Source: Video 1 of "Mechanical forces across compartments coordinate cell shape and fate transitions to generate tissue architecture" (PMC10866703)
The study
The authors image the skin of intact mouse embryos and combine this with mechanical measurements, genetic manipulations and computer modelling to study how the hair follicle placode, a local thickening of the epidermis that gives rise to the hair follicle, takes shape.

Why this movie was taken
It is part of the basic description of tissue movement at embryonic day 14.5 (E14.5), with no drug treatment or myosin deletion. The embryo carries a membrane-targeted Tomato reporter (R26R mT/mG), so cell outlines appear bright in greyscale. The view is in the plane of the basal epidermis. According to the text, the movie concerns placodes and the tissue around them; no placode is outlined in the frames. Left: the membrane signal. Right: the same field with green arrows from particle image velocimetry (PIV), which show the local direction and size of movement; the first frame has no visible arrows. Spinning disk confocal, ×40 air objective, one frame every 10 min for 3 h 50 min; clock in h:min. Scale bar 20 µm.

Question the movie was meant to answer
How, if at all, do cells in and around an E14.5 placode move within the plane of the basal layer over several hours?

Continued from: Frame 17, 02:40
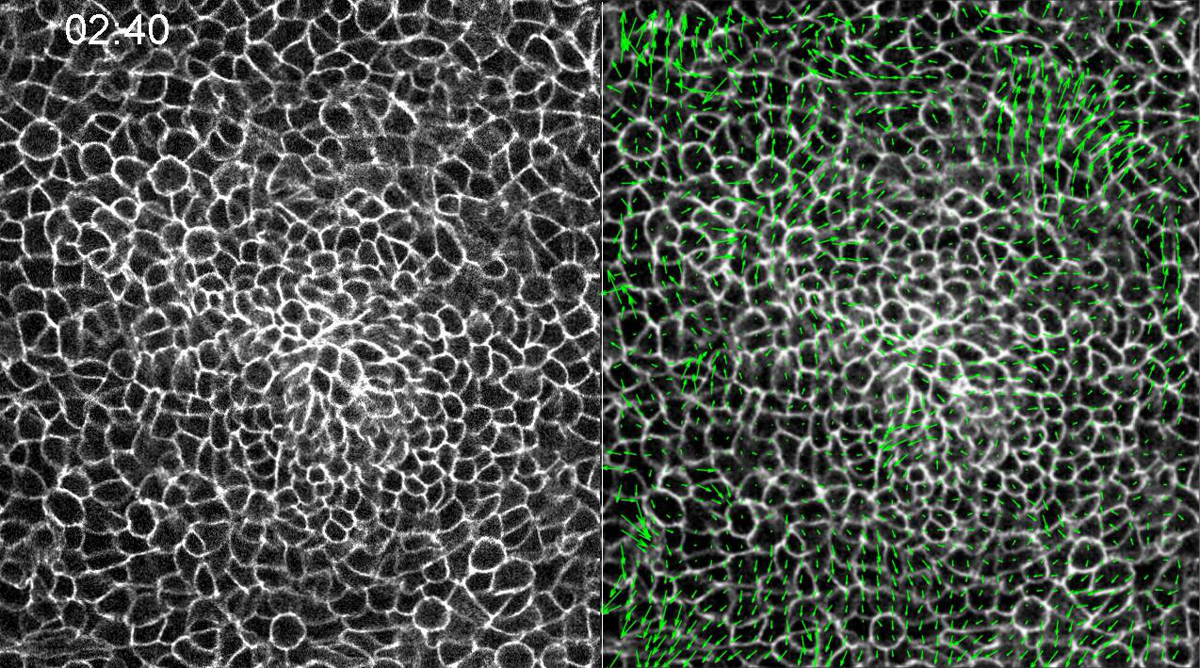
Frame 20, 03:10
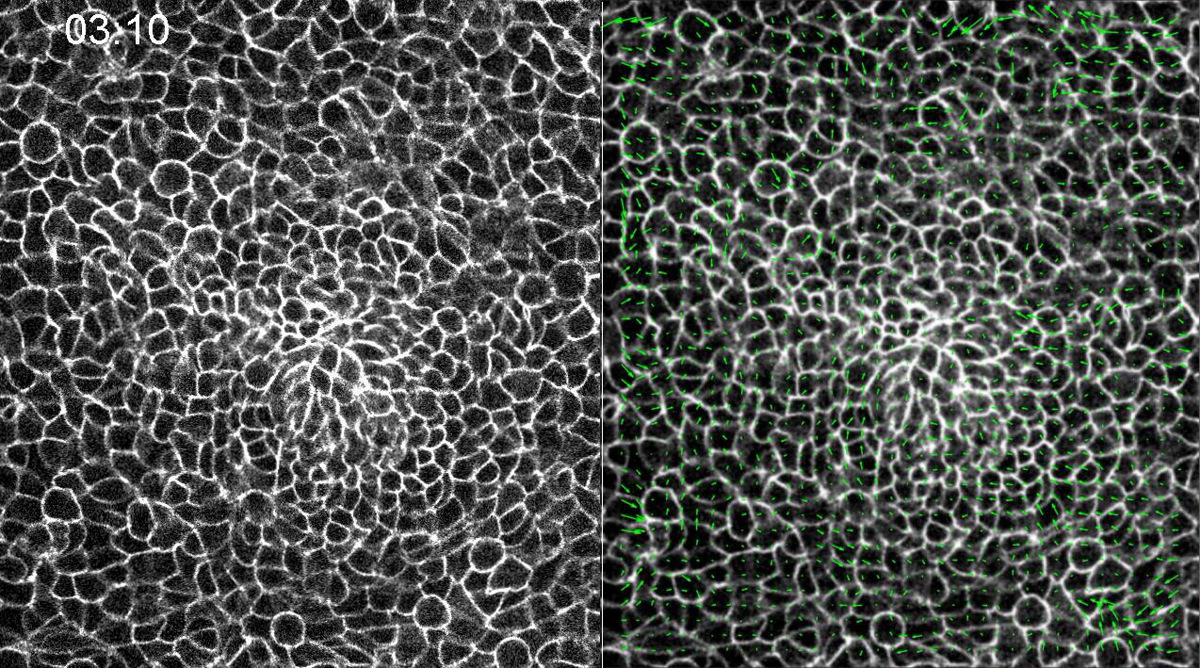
The placode regains inward movement in turns, one sector at a time, then quietens while its architecture holds. At 02:50 cells on one lateral flank stream toward the core as the opposite upper flank slides away, a mostly one-way shift that skin drift could explain. By 03:00 cells below the focus push up through it while the opposite flank moves inward, yet tissue above the focus carries on outward. By 03:10 most arrows are short, leaving only weak inflow on that same opposite flank. Brief, staggered contractile pulses fit this sequence, though tilting or depth changes could contribute.

Both membrane convergences persist with petal-like cells between them, so the second point is probably more than one passing optical section. Long profiles still fan out below, suggesting that cells stay anchored to shared narrow regions while the surrounding flow reverses. Another large rounded cell appears on the opposite lateral flank, probably entering mitosis, and several earlier round cells have still not visibly divided.

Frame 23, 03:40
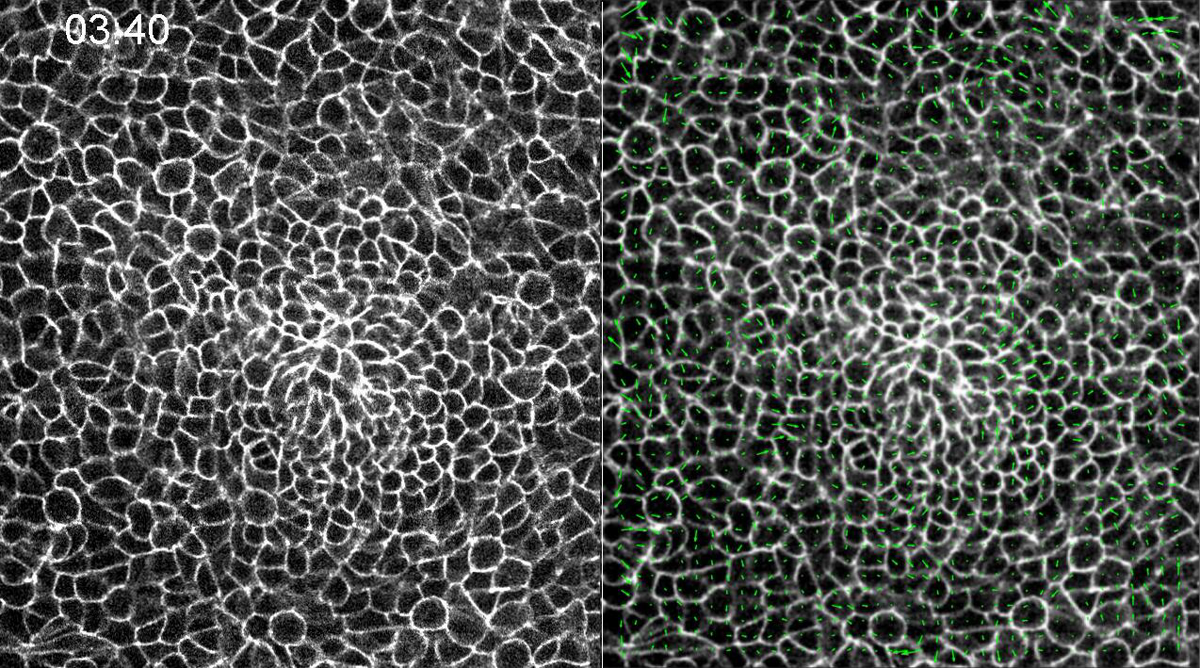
Placode cells make almost no net inward progress over this half hour, even though local flow keeps changing. At 03:20 the lateral flank still edges toward the core while epidermis above slides sideways. By 03:30 one side of the core is moving outward with a lateral stream, and tissue above is also moving away. By 03:40 most motion is weak, with a mainly outward drift on the opposite flank. Typical movement is now below 0.2 µm in 10 min, and the area of the core and its surrounding ring barely changes. Both membrane convergences, the petal-like cells between them and several surrounding cells keep nearly the same relative positions. Cells therefore seem to fluctuate around a stable arrangement, probably held by their junctions and shared lean, rather than stream steadily inward. Small skin movements or depth changes are enough to produce reversals of this size, without contractile pulses.

A cell below the radial array has become large and round, probably entering mitosis, and joins several interfollicular cells that have stayed round without dividing. Beside the lower array, a bright membrane still separates two stacked profiles within one rounded outline. The same pair was visible before this interval, so it is not a new division.

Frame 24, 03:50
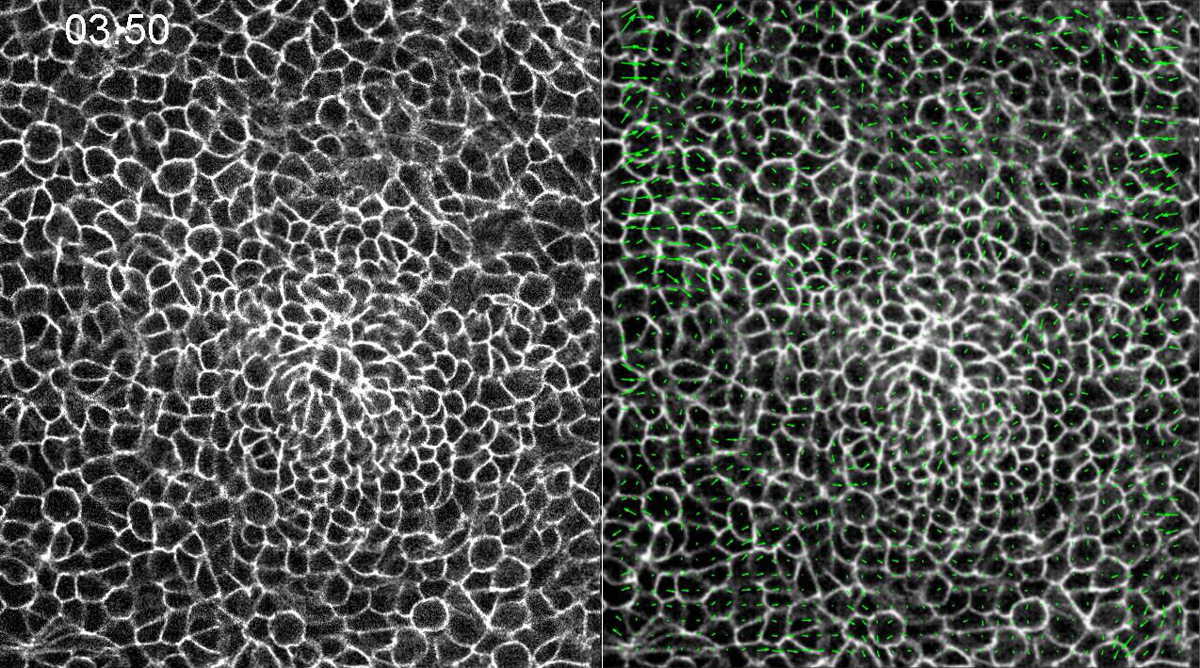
Epidermis well outside the placode moves gently toward it from both outer flanks, most coherently on the upper part of one, yet the placode core stays almost still. PIV arrows are longest near the two edges of the field, where tissue moves roughly 0.3 to 0.6 µm, and shrink to almost nothing around the two membrane convergences. The inflow therefore ends before reaching the core, and only a small patch above slides away. Surrounding skin may be shortening along one axis or pressing against a crowded placode that yields little; the placode reeling tissue in would be expected to move its own cells most. Because both flanks move inward, uniform drift cannot explain it.

The petal-like cells and long profiles below them keep their arrangement, with no clear neighbour exchange. The two stacked profiles beside the lower array still share their outline and crossing membrane, so no new division has occurred there, and the long-round interfollicular cells remain undivided. Across the recording, inward movement recurs and partly reverses, but leaves a net approach of about 2 µm around the placode, nearly all gained by 02:00. The movie supports modest, intermittent convergence that dies away, but cannot separate contractility, migration and passive skin deformation.

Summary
Placode cells here probably form a crowded, columnar cluster whose members lean or narrow toward two shared points, while junctions link them to broader, proliferating interfollicular cells. The radial arrangement exists at 00:00, so its assembly was not filmed. Epidermis converges from opposite flanks by 00:10–00:30, partly because the whole field shortens along one axis, but most strongly at the placode; it then slows by 00:40. Inflow returns at 01:00–01:10, breaks up by 01:40 and reaches farthest at 02:00, when surrounding tissue packs in while the core does not shrink. Part is given back by 02:30–02:40. Movement then fades: the typical step falls from 0.8 µm per 10 min at the start to about 0.2 µm after 03:00. The radial organisation persists throughout; the second membrane convergence is present at 00:00, becomes diffuse around 00:30–01:20 and is distinct again from about 01:40. Cells divide in the first 40 min, whereas later rounded cells mostly stay round. Contractility, migration, tissue recoil, skin deformation and changing focal depth could all contribute to the flow.

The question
Cells in and around the placode do move within the plane, with a modest net inward result. Matching the membrane pattern between frames shows tissue 25–85 µm from the centre about 1–2 µm closer by 00:30, 2–3 µm closer by 02:00, and still about 2 µm closer at 03:50. A disc of about 33 µm radius loses about 16% of its area by 02:00 and 14% by the end; one of 75 µm loses only about 5% by the end, so convergence is centred on the placode. It is uneven, with least net inflow from above, and the core itself moves little. I saw no clear neighbour exchange, but did not follow every cell. One plane cannot show whether cells migrate, are pulled or pushed, or tilt, nor whether the placode bends inward. In companion E14.5 ablation movies from this study, a cut inside the placode opens less than one in interfollicular epidermis, and after a cut around the placode the enclosed tissue retracts inward. A placode simply more tense than its surroundings is therefore not supported.

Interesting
First, mitosis seems to stall as the movie proceeds. Three cells outside the placode, and probably one at its margin, divide between 00:00 and 00:40. At least eight cells that round up after about 01:20 are still round at 03:50, some for more than two hours, with no division seen among them. Light exposure can prolong mitosis in human cells (PMC10620154), and a companion histone-labelled E14.5 movie also contains condensed chromosome figures that last about an hour. Persistence is clear; the cause is not. If the tissue was stressed, the fading movement might be partly an imaging effect too. Fewer exposures with a histone reporter would test this.

Second, placode profiles gather around two points about 17 µm apart. The placode may have multicellular rosettes rather than one contractile centre, or one plane may cut leaning cells unevenly. I am moderately sure of the pattern, not its meaning. Three-dimensional membrane imaging with a myosin reporter could decide.

Third, at 02:00 and 03:50 surrounding epidermis moves inward while the core does not shrink at 02:00 and barely moves at 03:50. The surroundings may compress a crowded placode, rather than the placode pulling them in. Confidence is low; cutting the surrounding ring during an inflow, with tracking in depth, would help.

